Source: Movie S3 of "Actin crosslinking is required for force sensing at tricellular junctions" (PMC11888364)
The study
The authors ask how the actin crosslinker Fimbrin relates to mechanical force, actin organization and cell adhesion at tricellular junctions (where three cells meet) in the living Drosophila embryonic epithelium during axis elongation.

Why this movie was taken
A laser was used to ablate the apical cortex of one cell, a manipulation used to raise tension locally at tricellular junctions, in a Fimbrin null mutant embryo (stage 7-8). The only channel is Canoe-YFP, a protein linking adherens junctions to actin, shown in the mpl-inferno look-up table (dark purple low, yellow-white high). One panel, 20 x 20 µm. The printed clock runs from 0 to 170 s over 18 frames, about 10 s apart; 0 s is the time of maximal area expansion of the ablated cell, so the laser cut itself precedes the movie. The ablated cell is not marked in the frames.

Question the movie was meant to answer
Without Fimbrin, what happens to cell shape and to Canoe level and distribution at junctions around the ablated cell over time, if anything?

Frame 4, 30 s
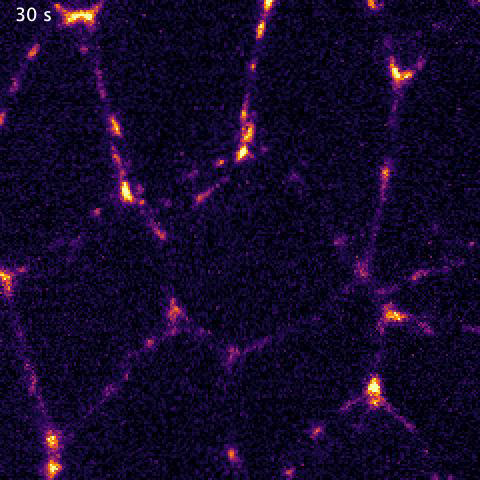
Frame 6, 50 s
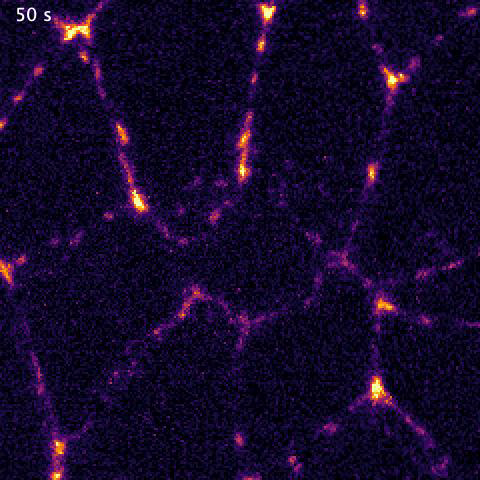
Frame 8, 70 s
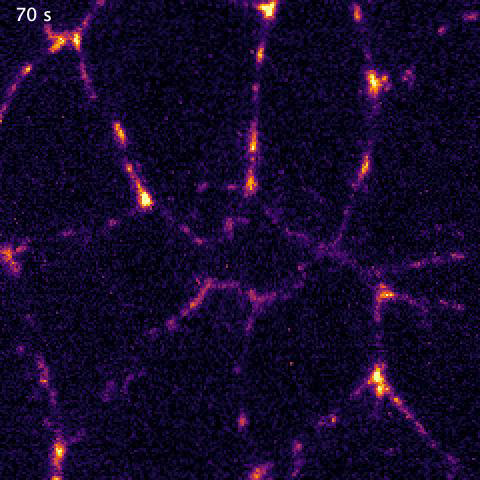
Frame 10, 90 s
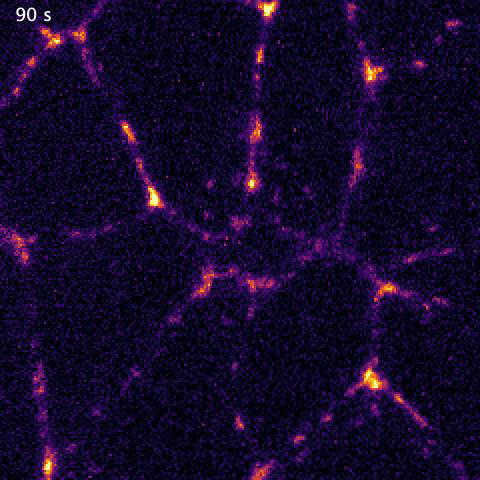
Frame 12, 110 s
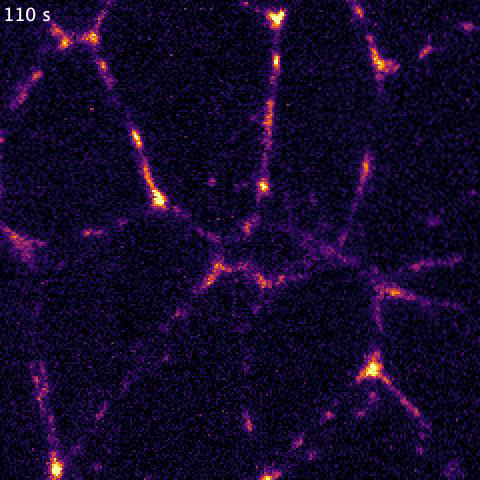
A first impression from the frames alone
The strongest Canoe foci stay outside the retreating rim while Canoe-poor contacts lengthen between them and the cell. Seen: the bright left focus moves little while the strand from it is drawn into the cell. A thin, weak contact of roughly 2.5-3 µm then separates the focus from the cell's left end. The top focus likewise ends up more than 1 µm outside the upper-left rim and becomes an isolated dot. Known from other work: Canoe normally enriches at tricellular vertices and responds to tension. Inference: Canoe may fail to move with, or rebuild at, a vertex that is displaced quickly without Fimbrin, leaving an old hotspot and a poorly loaded new corner. Alternatively, the left focus was a short multi-cell junction that simply opened up. My earlier notes say the bright foci stay at the cell's corners in the single wild-type movie, which makes this the most promising genotype difference.

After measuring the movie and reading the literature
Bright spots outside a wound rim: probably ordinary geometry
In one fly embryo lacking Fimbrin, two bright spots of the junction protein Canoe end up outside a wounded, shrinking cell; the left one was probably already a neighbouring corner on a contact that then lengthened, the top one stays unexplained, and no effect of losing Fimbrin is shown.

The test that would settle this, Canoe and a membrane marker in the same wounded cell, cannot be run on these movies. What follows is one cell in one Fimbrin embryo.

Two bright Canoe spots do end up outside the shrinking cell. The left spot moves 1.4 µm while the cell's dim left tip moves 3.3 µm, and their distance grows from 1.9 to about 3.5 µm. The top spot lies 1.3-2.2 µm outside the rim from 60 s on, but itself moved 2.9 µm. The left contact was already about 1.9 µm long at the first frame and carries more Canoe than the cell's own left wall.

The proposed meaning, that Canoe cannot follow a quickly moving vertex without Fimbrin, is not supported as a general rule. Of five tracked corners, two have trailing spots and three keep a Canoe peak; two of those three travelled as far as or further than the left tip, and faster. They were dimmer corners, so they do not prove that a strong spot would follow.

My preferred reading for the left spot is ordinary geometry: it marks a corner of three neighbours, on a short contact or nearly fused four-cell junction that opens as the cell contracts. Figure 3J shows what matches this cell before the cut, with the spot and a strand running inward. With a membrane marker, 4 of 5 contacts next to the wounded cell are longer at the end: 2 of 2 in wild type and 2 of 3 in Fimbrin. In the same Canoe movie, the distance to a separate bright vertex on the right also grew, from 2.3 to 3.4 µm before easing to 2.7.

Several results go against me. In the wild-type Canoe movie, neither of two contacts lengthened lastingly, although one bright spot there is outside the rim throughout. The top spot began on the rim and then lagged, and dots remained along the old rim. Projection of ten slices over sloping walls, an opening contact or slippage of membrane past Canoe remain possible.

The parts of the paper read report Canoe intensity, adhesion gaps and faster four-cell resolution, not spot position. The nearest known work shows neighbour contractility driving growth of new contacts from multicellular vertices, and ectopic tension speeding it. What is left is a description of Canoe's position in one such event. No genotype difference and no cause is shown.

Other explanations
1. Canoe fails to follow a fast vertex without Fimbrin: about 10%. For: 2 of 5 corners trail, residual dots, dim left tip (18-54), no such trailing in the one wild-type movie. Against: 3 of 5 corners keep a Canoe peak, two of them moving as far or faster; the left offset precedes the cut. The untrailed corners were dimmer, so this is not a full refutation.
2. At f1 the left focus was the ablated cell's own 4-cell corner, the strand its side wall, later turned into a neighbour contact: about 30% (a form of the geometry reading). Dots of the top rim point toward the focus at f1; in Fig. 3J at 0 s they appear to meet the wall about 1 µm below it.
3. Projection of ten z-slices with broad sloping walls: about 20% contribution, mainly top focus and dots. Untested; no z-stack.
4. Local loss of adhesion, rim membrane separating from the top cell: about 8%. The paper reports more E-cadherin gaps in Fimbrin mutants; no membrane marker here.
5. Drift or noise: unlikely, distances are within-frame and exceed the error.

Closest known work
PMC4775222 (opened, passages) is nearest: in this tissue new contacts grow out of multicellular vertices, in pulses tied to contraction of neighbouring cells; ectopic tension more than doubles the elongation rate, and single-cell wounds are among its methods. Same: contraction pulling a contact open. Differs: outline markers, no Canoe-focus position, no Fimbrin mutant.
PMC11888364 (source, opened): same experiment; reports Canoe intensity and faster 4-cell resolution, not focus position.
PMC6894751 (opened, passages): rosette centres contain separate tricellular vertices joined by very short junctions. Differs: Sidekick, no wound.
PMC6037471 (opened, passages): vertices at the two ends of one interface move independently. Differs: E-cadherin, no wound.
Left as new: only the description of where Canoe sits while such a contact lengthens, in one cell.

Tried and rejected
A general failure of Canoe to follow vertices: 3 of 5 corners keep theirs. 'Wild-type foci all stay at the corners': one of the brightest wild-type foci sits 3.4-4.2 µm outside throughout. 'Canoe-poor contact' as a special feature. My own first version rested on one membrane contact per movie; three more were measured, and one did not lengthen. Saturation and repeated frames checked, not responsible. Journal version unavailable. Not achieved: assigning the top focus to a membrane vertex. Lower-left to tip line readings in late frames are unusable (line too short).

